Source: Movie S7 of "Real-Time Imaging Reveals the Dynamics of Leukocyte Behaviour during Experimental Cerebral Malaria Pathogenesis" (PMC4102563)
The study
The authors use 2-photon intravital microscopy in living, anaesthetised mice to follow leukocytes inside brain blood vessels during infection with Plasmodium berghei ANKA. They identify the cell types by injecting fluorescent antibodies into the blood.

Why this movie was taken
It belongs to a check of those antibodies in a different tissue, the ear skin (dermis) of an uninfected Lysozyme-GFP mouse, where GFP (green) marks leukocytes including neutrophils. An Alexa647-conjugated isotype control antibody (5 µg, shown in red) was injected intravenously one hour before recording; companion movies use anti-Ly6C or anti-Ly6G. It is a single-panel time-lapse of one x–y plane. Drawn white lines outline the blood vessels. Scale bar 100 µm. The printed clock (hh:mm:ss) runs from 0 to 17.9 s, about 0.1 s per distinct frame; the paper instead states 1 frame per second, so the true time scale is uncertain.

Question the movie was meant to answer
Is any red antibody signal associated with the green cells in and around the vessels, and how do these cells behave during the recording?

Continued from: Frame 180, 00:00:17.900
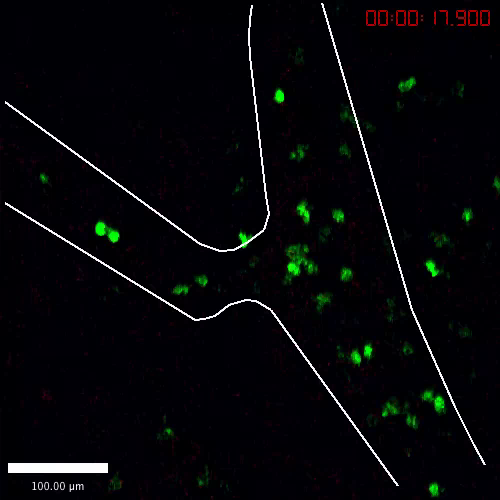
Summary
Leukocytes expressing Lysozyme-GFP, probably mostly neutrophils, travel through a dermal venule whose upper limb and side branch merge into the lower limb (flow direction clear by 0.3 s). Fast cells follow an antibody-bearing plasma stream only about 15–30 µm wide, so the lumen is much narrower than the drawn outline; many of the stationary cells near the outline lie outside this stream and may be perivascular. Cells interact with the wall to very different degrees: some move tens of micrometres per frame, others roll in steps, and others stay put. This fits selectin-mediated rolling with integrin-mediated arrest, as known from other skin venules, but the movie shows no adhesion molecules.

Attachment turns over throughout. Passing cells slow at the side-branch wall site and then move on (7.5–10.1 s). The resident there and the long-held lower-limb cell leave by 12.4 s, and a bright upper-limb cell leaves at 17.2–17.3 s after about 60 frames, so even long holding was reversible. New captures follow (14.1–17.2 s), and fast cells still pass held ones at 17.9 s. One cell beside the branch mouth moves outward across the drawn wall, but a single plane cannot prove emigration.

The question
I saw no isotype signal associated with GFP-positive cells, whether isolated, crowded, held or later released. The little signal over cells rises with GFP brightness in the same way inside and outside the outline, as optical or display bleed-through would. Antibody was present: the side-branch stream is about four times brighter than its surroundings at the start and still about 1.6 times at the end, over a noisy background. In the companion movies, anti-Ly6C and anti-Ly6G give clear punctate or surface signal on some GFP-positive cells, so such labelling can be seen, although display scaling may differ between movies.

Overall, the movie answers clearly for cells in the stream, within detection limits. Cells outside it are also uncoated, but antibody may not have reached them. Behaviour is clear qualitatively; absolute speeds depend on the time scale. The paper's 1 frame per second fits better: fast cells then move at tens of µm/s, near the 57 µm/s reported for rolling neutrophils in ear-lobe venules of non-diabetic mice (PMC7700516).

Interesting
1. Some held cells crawl against flow. The long-held lower-limb cell moves about 17 µm upstream by 8.6 s, and the side-branch wall cell moves about 15 µm downstream by 4.1 s, then about 15 µm back upstream by 10.6 s, while other attached cells stay within a few micrometres. At 1 frame per second these are about 12–18 µm/min; patrolling monocytes crawl with or against flow at about 17 µm/min in dermal vessels, whereas neutrophils tend to go downstream (PMC5742122). Confidence is high for the movement, low for cell identity. Ly6C and Ly6G labelling with LFA-1 or Mac-1 blockade would test it.

2. One side-branch wall site delays at least three cells, and its resident later leaves. It could be rich in endothelial ligand, have low shear, or offer bonds to the resident cell. Confidence is moderate that the site slows cells, low on the cause. P-selectin and ICAM-1 labelling, flow mapping and selectin or PSGL-1 blockade would separate these.

3. A leukocyte beside the branch mouth appears near the stream's edge by about 3.3 s, elongates to nearly 30 µm, then withdraws its lumen-facing end and shifts about 25 µm outward across the drawn wall by 17.9 s (about 10 µm/min at 1 frame per second). It may be emigrating, crawling perivascularly, or a tilted cell drifting through focus. Confidence is high for the displacement, low for emigration. Z-stacks with plasma dextran and an endothelial label would decide.

